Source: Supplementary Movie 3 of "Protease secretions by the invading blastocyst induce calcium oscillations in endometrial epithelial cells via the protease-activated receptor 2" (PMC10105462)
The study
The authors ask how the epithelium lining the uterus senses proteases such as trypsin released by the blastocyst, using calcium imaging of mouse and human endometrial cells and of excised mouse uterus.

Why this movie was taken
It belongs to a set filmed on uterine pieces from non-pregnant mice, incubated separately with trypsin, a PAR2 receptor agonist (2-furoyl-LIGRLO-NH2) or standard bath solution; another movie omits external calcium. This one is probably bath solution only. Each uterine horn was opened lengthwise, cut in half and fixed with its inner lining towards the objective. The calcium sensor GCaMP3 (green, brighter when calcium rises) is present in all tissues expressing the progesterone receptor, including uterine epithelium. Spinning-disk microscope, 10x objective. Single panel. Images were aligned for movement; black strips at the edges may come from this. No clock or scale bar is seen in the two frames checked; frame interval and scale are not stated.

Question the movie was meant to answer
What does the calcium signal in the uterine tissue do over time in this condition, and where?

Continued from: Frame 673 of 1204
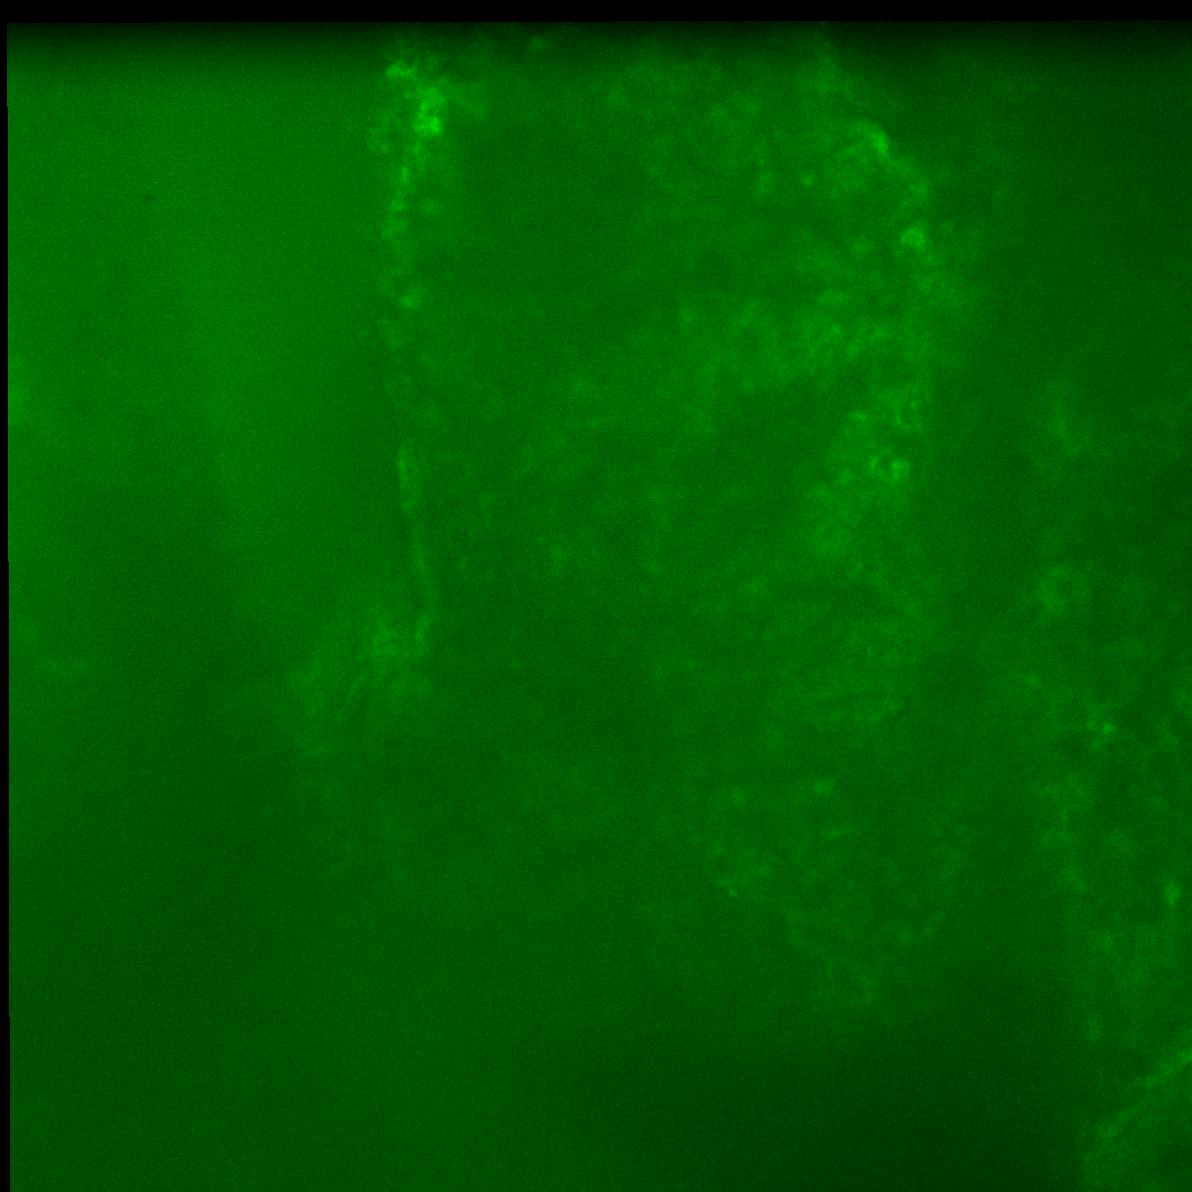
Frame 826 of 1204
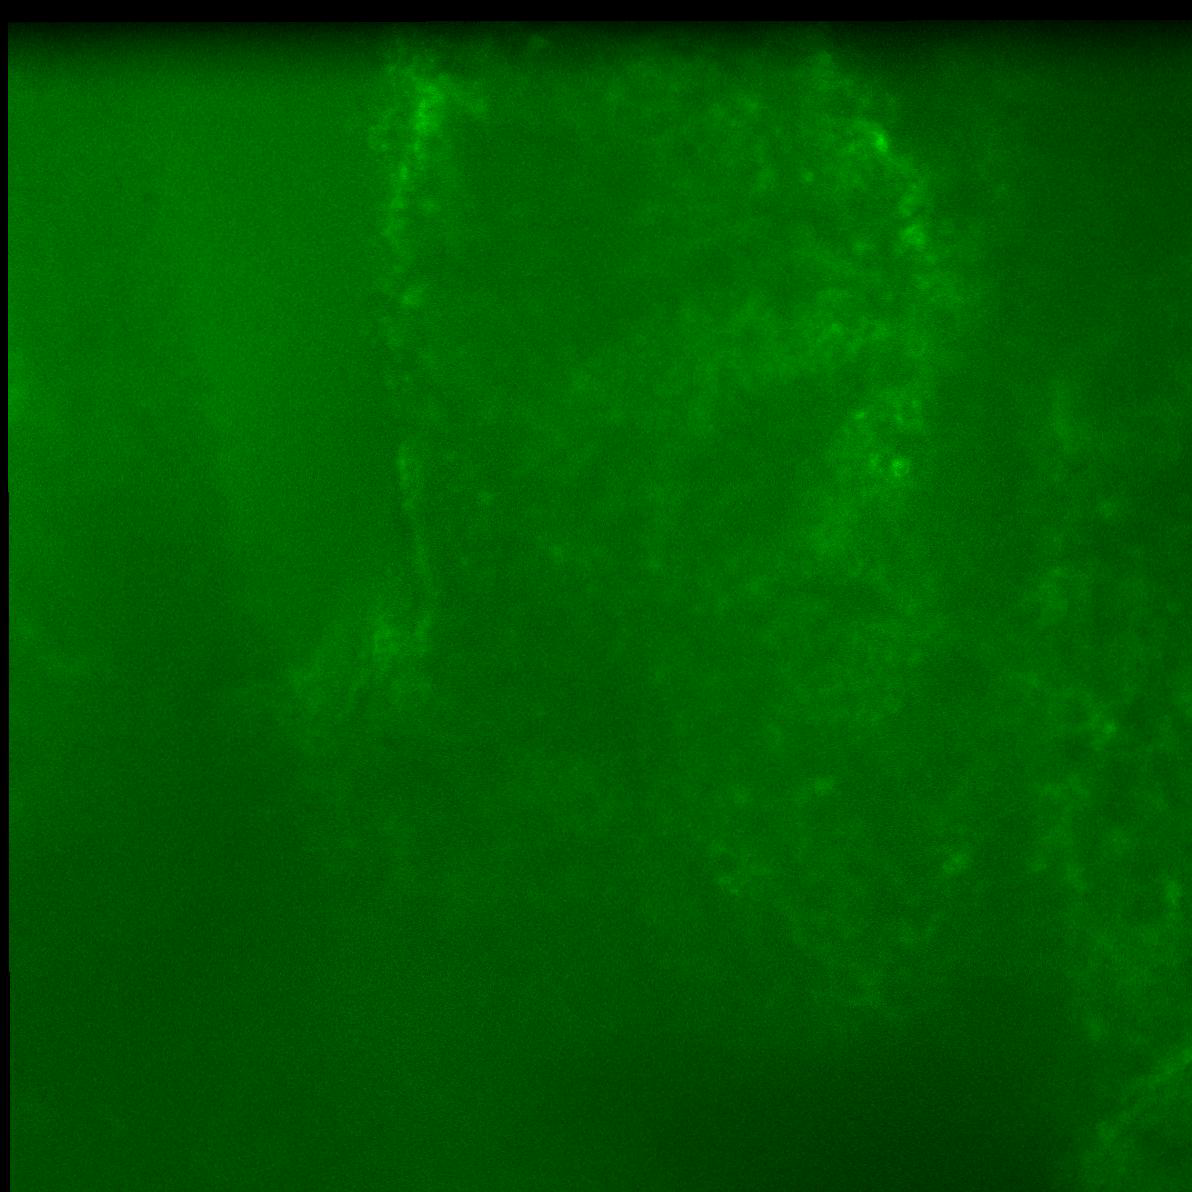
Brief, local calcium firing continues at an unchanged pace. The two adjoining cells on the oblique ridge that rose together near frame 652 do so again near frame 703, about 50 frames later, which strengthens the case that these neighbours are coupled or share a trigger. Beside the upper-edge group one cell flashes near frame 712, and a spot within the group rises and falls near frame 739, so that group still carries changing calcium.

An elongated cell below the ridge flashes near frame 745, at about the same time as a small group on the neighbouring patch's inner side and the patch's outer-edge cell. Next, a cell in the lower cluster fires, then a single cell lower in the fold shines strongly near frame 769, and the patch's lower group keeps its rhythm with a rise near frame 775. The tissue between these sites stays dim, so separate firings fit better than a travelling wave. The outer-edge cell has its own steady interval of about 170 frames, different from the lower group's, as expected of independent oscillators rather than a shared pacemaker. Repeated IP3-driven release limited by store refilling is the likely mechanism, though nothing here tests it. The ridge pair stays bright.

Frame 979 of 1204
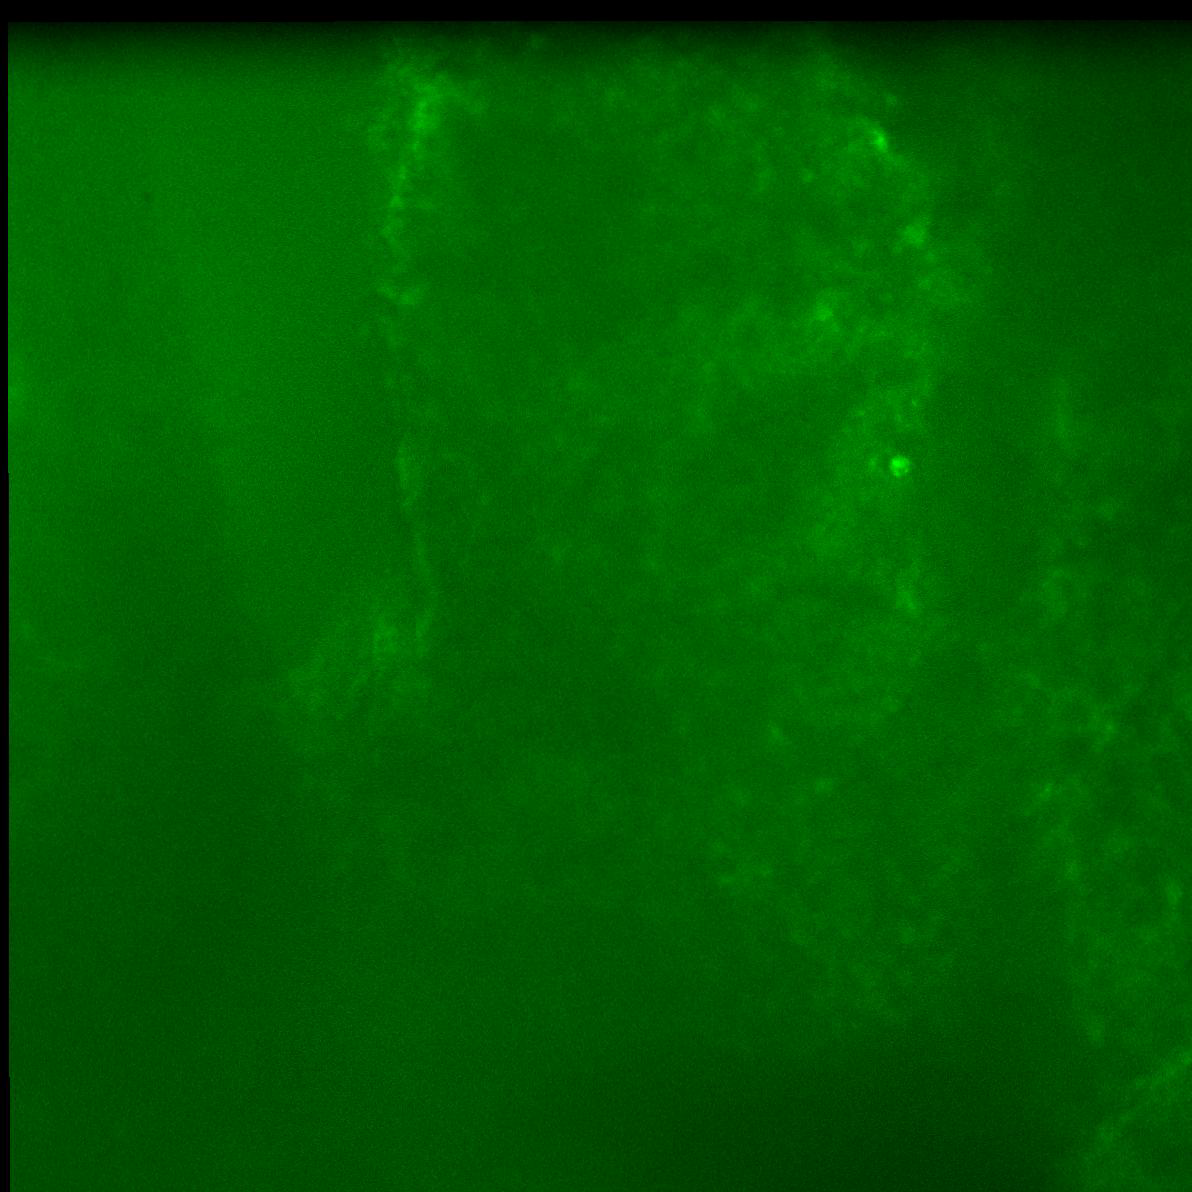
One round cell in the ridge pair has raised its calcium and held it there, unlike the brief flashes nearby. It climbs over about 50 frames, from roughly frame 845 to 900, about doubles its contrast and stays level, while its partner shows only brief flickers, so a general focus change is an unlikely cause. Sustained calcium entry after store release could hold such a plateau, as could injury with failing calcium removal; this movie cannot separate them. My label of the pair as steadily bright needs correcting: this cell's signal changes. A ridge cell a few cell-widths away flashes as the climb begins, but others between them do not, and the plateau recruits no visible ring of neighbours.

Elsewhere the short, unsynchronised firing goes on. A cell beside the upper-edge group fires near frame 880, a small site on the neighbouring patch's inner side flashes near frame 895, and the patch's lower group and outer-edge cell follow near frames 913 and 919, each again at its usual interval. Late on, a small group below the ridge and a cell above it both light, but the intervening tissue stays dim, arguing against strong local spread.

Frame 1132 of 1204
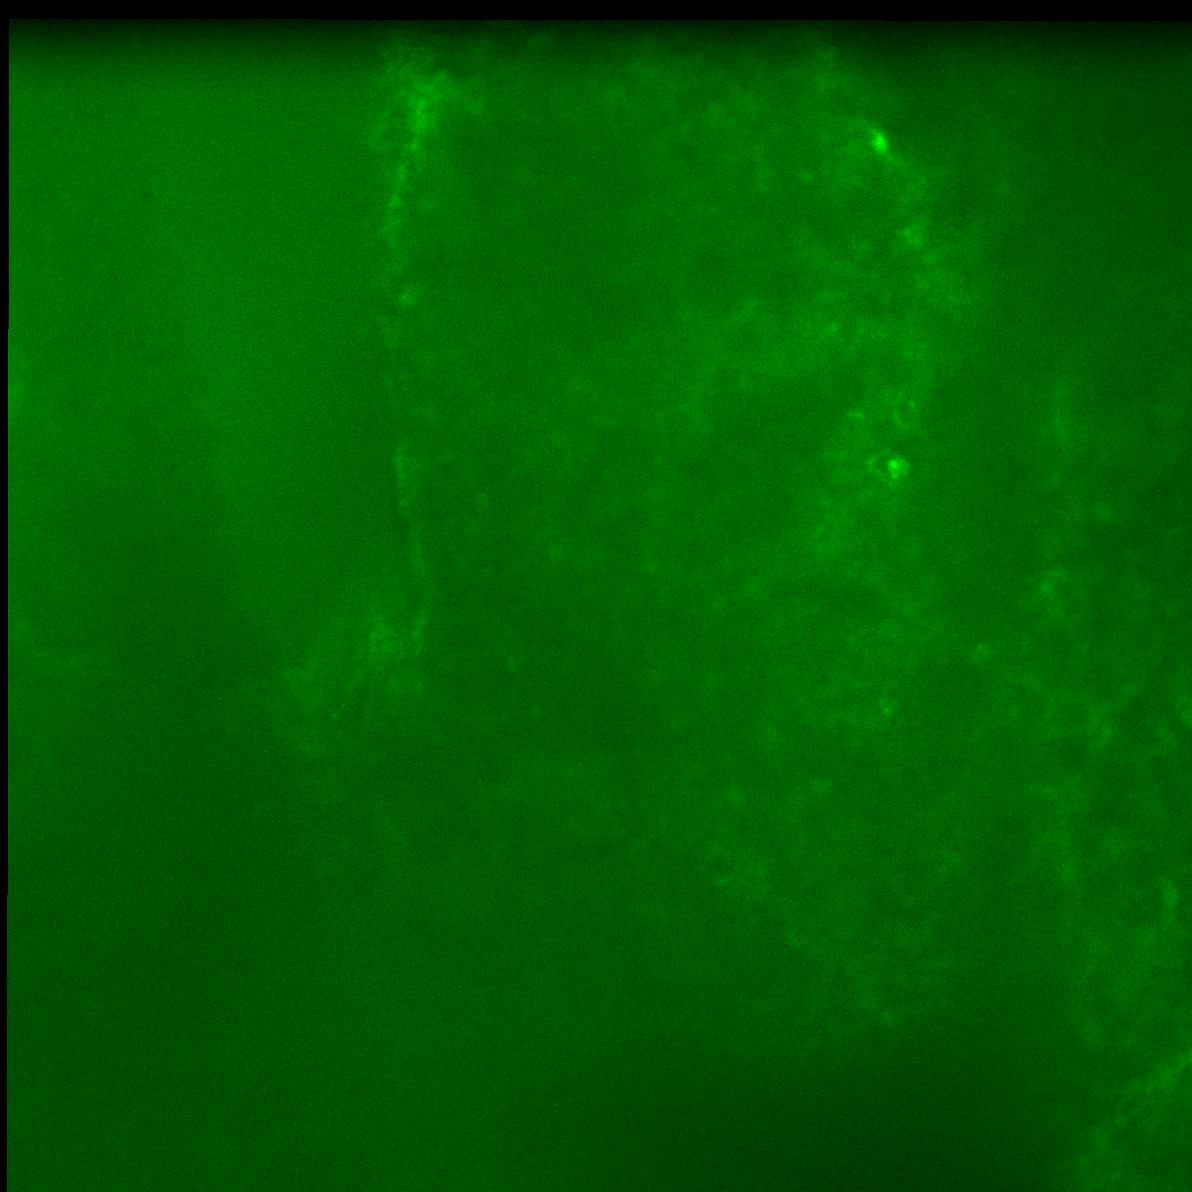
The plateau cell is still holding high calcium, though its signal has sagged by about 15%, while its surroundings keep producing brief, local rises. It recruits no tissue around it, and its partner stays dim. This favours sustained calcium entry or impaired removal, perhaps after injury, over repeated short store release, though neither can be tested here.

The two sites lit above and below it earlier go dark early on. The lower fold is not silent: one cell fires near frame 1018 and the lower cluster near frame 1027. The patch's lower group and a cell beside the upper-edge group both rise near frame 1035, far apart, and the fold's outer margin above the plateau cell brightens near frame 1042 and subsides. Later, a second cell beside the upper-edge group flashes near frame 1102, at about the same time as a distant small group below the plateau cell; the first soon vanishes and the second leaves only a weak spot. Their separation fits independent firing by sites that each recur on their own schedule. Last, from about frame 1115, a cell on the upper margin opposite the upper-edge group brightens by about a third within some 20 frames and is still high.

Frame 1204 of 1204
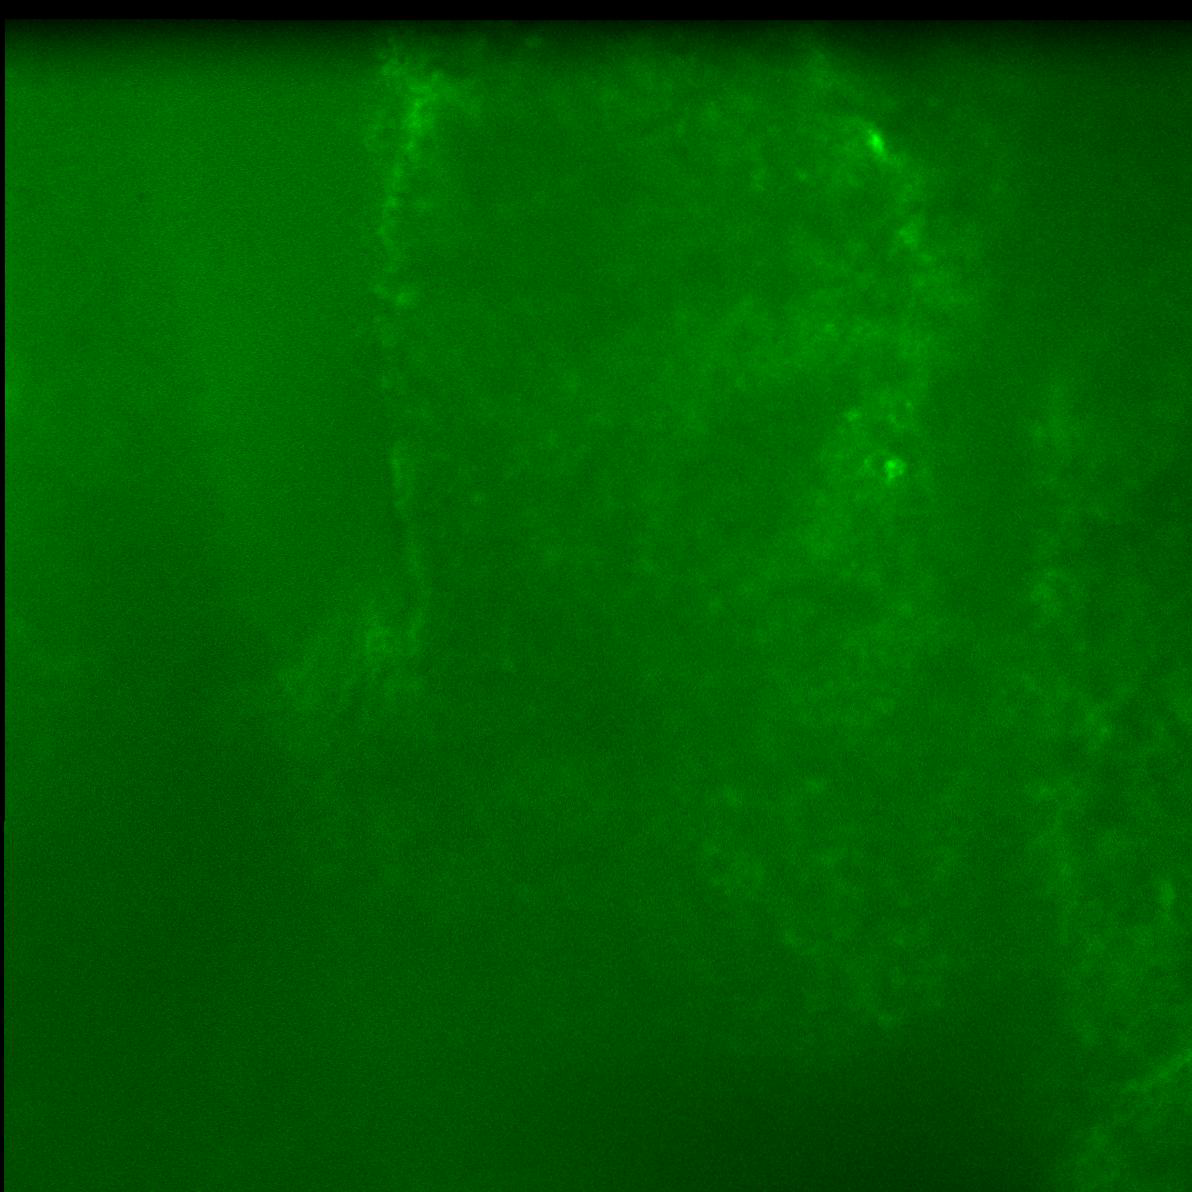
The lining ends the movie still firing locally, with two cells holding raised calcium. The plateau cell stays bright to the end, slowly sagging by about another tenth, and still recruits no neighbours. The cell on the upper margin that had just brightened also remains high throughout, so its rise outlasts the typical brief flashes; slow calcium removal or continued entry could explain this, though neither is tested. The weak spot left below the plateau cell disappears, as expected when a short release is cleared by pumping calcium back into stores or out of the cell.

The neighbouring patch's lower group fires once more near frame 1180, about 145 frames after its last rise: nine firings across the movie at 120 to 175 frame intervals. A site beside the upper-edge group peaks near frame 1195 and is fading in the last frame, and a few cells in the lower fold rise weakly. Calcium activity across the movie remains scattered and unsynchronised, with no tissue-wide wave, yet some single sites keep a steady rhythm. If only bath was present, this is the background against which a protease response must be judged.

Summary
The uterine lining senses its surroundings partly through calcium: in human uterine epithelial cells, trypsin acting on PAR2 drives store release followed by store-operated entry (PMC8381647). Here, probably with only bath solution, GCaMP3 reports scattered calcium rises in single cells and small groups, typically about 18 frames long at half height. Firing is busiest in the first 60 frames, about 79 strong rises per 100 frames, then falls to 39 by frame 214 and 26 by 367, and continues without a lull at roughly 12 to 19 to the end. Many sites fire repeatedly, some on a steady rhythm of their own. Near frames 845 to 900 one round ridge cell climbs to a plateau and holds most of it to frame 1204. A cell on the upper margin rises from about frame 1115 and also ends bright. No front crosses the lining. Store release and refilling probably produce the brief rises, but this is untested. The fold loses almost half its fine contrast, mostly by frame 673, as focus or the tissue shifts, so part of the early fall in firing may be lost detection.

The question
In this probable bath condition, most cells stay dim while local, unsynchronised rises occur along the ridge, the fold's margins, the lower cluster and the neighbouring patch. Strong rises at nearby sites coincide no more often than expected by chance, and no tissue-wide rise or wave was seen. Some pairs of adjoining cells do fire together. The movie answers where and how calcium changes only partly: frame timing is unknown, and the sensor is not restricted to epithelium; one active cell has branched processes that suggest stroma. The condition is not certain either. Local firing also occurs in the paper's other movies, and trypsin evokes oscillations or plateaus in human uterine epithelial cells, so the pattern alone does not prove bath. Here firing is already under way in the first frames, with no later onset of a general response.

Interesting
1. Some sites behave as independent oscillators. The neighbouring patch's lower group fires nine times, every 120 to 175 frames, and a cell at that patch's outer edge and a site on the fold's opposite margin keep intervals near 170 and 135 frames, far more regular than random timing and out of phase with each other. About 38 of 206 active sites fire five times or more. Store refilling could set each period. Confidence in the rhythm is high, in its cause low. Thapsigargin, removal of external calcium, apyrase and purinergic blockers would help, and the same analysis after trypsin would show whether protease changes the rhythm.

2. A ridge cell switches to a lasting calcium plateau (about 845 onward) without visibly recruiting neighbours. It could reflect continued entry, failing calcium removal after injury, or a distinct cell type. I am fairly sure of the brightening, unsure of the cause. Removing external calcium, adding a dead-cell dye and staining the same cell afterward would separate these.

3. The initially bright upper-edge group ends at about a third of its starting signal, but rises again near frames 200 to 290 and 740 on the way. Calcium may be recovering after cutting with renewed release, or the cells may be leaving focus. Bleaching alone fits poorly, because overall signal rises here while it falls in the paper's other movies. Confidence is low. A calcium-insensitive reference fluorophore and z-stacks would test it.

